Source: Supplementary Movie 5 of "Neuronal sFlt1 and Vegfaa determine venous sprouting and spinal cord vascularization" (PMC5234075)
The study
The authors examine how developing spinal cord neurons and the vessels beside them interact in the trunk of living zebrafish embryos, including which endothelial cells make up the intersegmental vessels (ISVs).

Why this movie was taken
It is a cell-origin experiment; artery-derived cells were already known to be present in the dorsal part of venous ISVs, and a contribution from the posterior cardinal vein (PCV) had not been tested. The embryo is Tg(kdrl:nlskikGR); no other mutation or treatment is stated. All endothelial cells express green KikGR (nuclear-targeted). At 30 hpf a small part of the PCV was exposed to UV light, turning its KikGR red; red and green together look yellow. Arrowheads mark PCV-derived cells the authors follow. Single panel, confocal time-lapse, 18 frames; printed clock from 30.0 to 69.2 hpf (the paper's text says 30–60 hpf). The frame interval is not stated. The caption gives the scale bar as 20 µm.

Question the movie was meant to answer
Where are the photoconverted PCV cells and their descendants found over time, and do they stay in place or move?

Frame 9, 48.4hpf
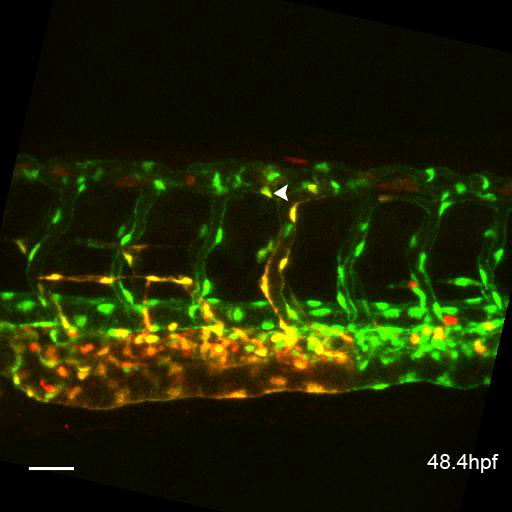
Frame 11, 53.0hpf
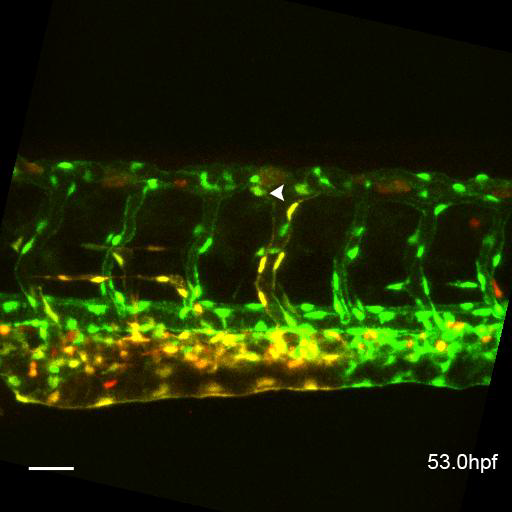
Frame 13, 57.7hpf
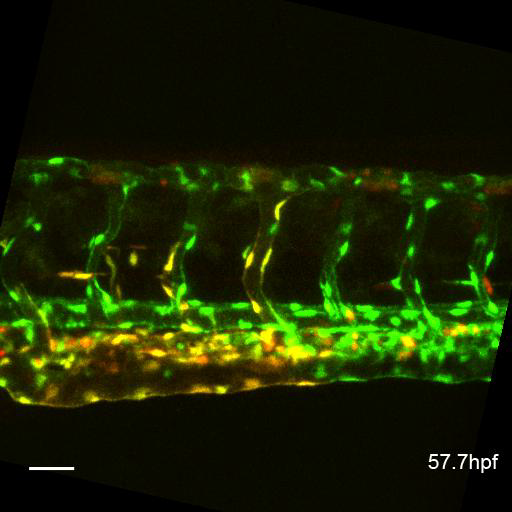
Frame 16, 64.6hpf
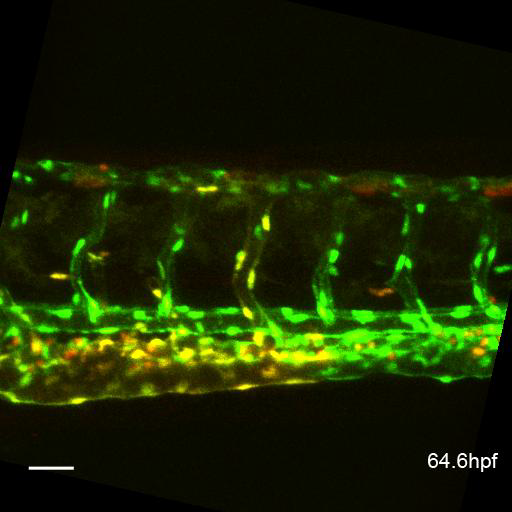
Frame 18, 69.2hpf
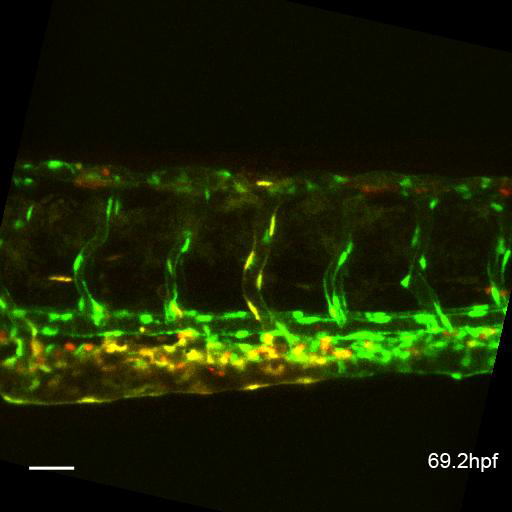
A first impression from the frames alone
Converted venous cells slide ventrally past an unconverted neighbour that stays in place. In the frames, the unconverted nucleus of the upper ISV holds nearly the same level from about 48 to 69 hpf. Around 55-60 hpf the top converted nucleus sits in the corner with the DLAV. It then drops back until it almost overlaps the unconverted nucleus by 64.6-69.2 hpf, while the lower converted nucleus moves away below it. Cells in one vessel therefore change spacing, which trunk growth or movement of the whole vessel would not produce. Inference: PCV-derived and probably artery-derived cells may respond differently to flow or adhere differently, so the retained cell acts as an anchor while venous cells rearrange around it. Ventral movement also runs along the expected venous flow, opposite to the usual migration against flow.

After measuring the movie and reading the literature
Some vein nuclei shift, not by cell origin
In one vein of one fish embryo, two of four nuclei from vein-derived cells shifted downward around 60-65 hours while the other two stayed level with a nucleus of different origin, so origin alone does not decide which nuclei move.

Tests this claim needs but cannot have here come first: cell borders, depth, blood flow, and a second vessel with marked origin. None is in the files. One vessel in one embryo was measured.

Zebrafish trunk veins are built partly by cells that climb from the posterior cardinal vein into vessels first made by artery-derived cells. The first reader saw vein-derived (converted) nuclei drop past a stationary unconverted neighbour and proposed that the neighbour is an anchor with different adhesion or flow response.

A relative shift exists. Between 58-60 and 65-69 hpf, two of four converted nuclei in this vessel moved ventrally, by 9 and 14 px relative to the dorsal aorta, while the one unconverted nucleus moved 3 px dorsally, within error. The gap above the unconverted nucleus fell from 22 to 10 px and the gap below rose from 29 to 46 px; drift or uniform growth cannot do this. But the upper nucleus never passes its neighbour, its net descent since 48-53 hpf is only 7 px, and the neighbour itself dips by 9 px in one frame.

The origin explanation fails inside the same vessel. The other two of four converted nuclei keep level with the unconverted nucleus over the same period (changes 1.6 and 0.7 px). Origin alone therefore does not sort movers from non-movers.

What does sort them is not settled. Both movers lie on the tailward edge and both still converted nuclei on the headward edge, but the unconverted nucleus lies about mid-tube, and two nuclei per edge are few. The movers may also be sisters (inference). In one wild-type vessel, nuclei on opposite walls also re-space: in one interval the left rises while the right stays, in the next the left falls while the right rises. The fall follows a probable division, so this is only a partial match.

Nuclear movement inside cells is a serious rival. The source paper reports nuclei migrating within these vessels at up to 1 µm/min and plots such movements in flt1 mutants (Fig. 3), more than enough for this shift. Tilt of the vessel in projection is less likely but not excluded.

The paper does not describe this late shift; its Fig. 4f, labelled 60 hpf, resembles the frame printed 41.5 hpf. The nearest opened work is PMC6119192, where cells move over each other and nuclei of one vessel change spacing; PMC6294260 and PMC6737902 describe the dorsal migration. What is left is one late, ventral example, of low interest.

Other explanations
Only nuclei move inside fixed cells (about 30%). For: the reporter is nuclear; the source paper reports nuclei migrating within ISV cells at up to 1 µm/min and over tens of µm in flt1 mutants at this age (Fig. 3k-l), ample for this shift; T's transient rise and changing shape fit. Against: T and M shift in the same direction. Not excludable without junctions.
Origin-specific anchoring by the unconverted cell (about 4%). For: G is still. Against: L1 and L2, converted, are equally still; n=1 unconverted.
Twist or tilt in projection (about 12%). For: x drift and changing DA tilt; G may lie at another depth. Against: the M-L1 shear, about 19 px, is about the width of the tube and both are edge silhouettes. No z data, so not excluded.
Drift, growth, display or identity swap (about 4%). Against: internal gaps change gradually over frames 14-16.
Movement with flow: untested, flow is not imaged.

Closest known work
Nearest: PMC6119192 (Paatero 2018; opened by passages): endothelial cells move over each other, with relative movement of stalk-cell nuclei in ISVs measured. Same: nuclei of one vessel change spacing. Differs: earlier stage, junctions seen, no origin label.
PMC6294260 (Weijts 2018; opened by passages): vISV cells migrate against flow and push arterial cells into the DLAV. Differs: dorsal direction.
PMC6737902 (Geudens 2019; opened by passages): vISV nuclei move dorsally, only 52% of vISV cells have dorsal polarity; tracked 32-54 hpf.
PMC4895482 (Kwon 2016; opened by passages): venous cells usually less polarised than arterial ones.
PMC5234075 (source; opened): nuclear migration within ISVs, Fig. 3.
PMC4401640, PMC13723401: search entries only, not opened.
Left as new: a late ventral shift of two nuclei in one vISV with cells of known origin beside them; no paper found describes it.

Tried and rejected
My earlier grouping of G with the headward wall: withdrawn, since G is mid-tube. My earlier by-eye WT match: now measured and weakened, since the falling nucleus follows a probable division. Phase correlation as sole reference: disagreed with the DA edge by 3-4 px, so internal gaps were used. Headward ISVs as controls: the +13 px track is a peak swap by eye; the +15 px track, an unconverted nucleus two ISVs headward, looks like real ventral movement by eye but lies where DA tilt correction is largest, so it is not counted; if real it also speaks against origin. Automatic linking in WT Movie 4 broke in the upper ISV. Not possible here: junction, depth and flow tests. Three searches found nothing closer.

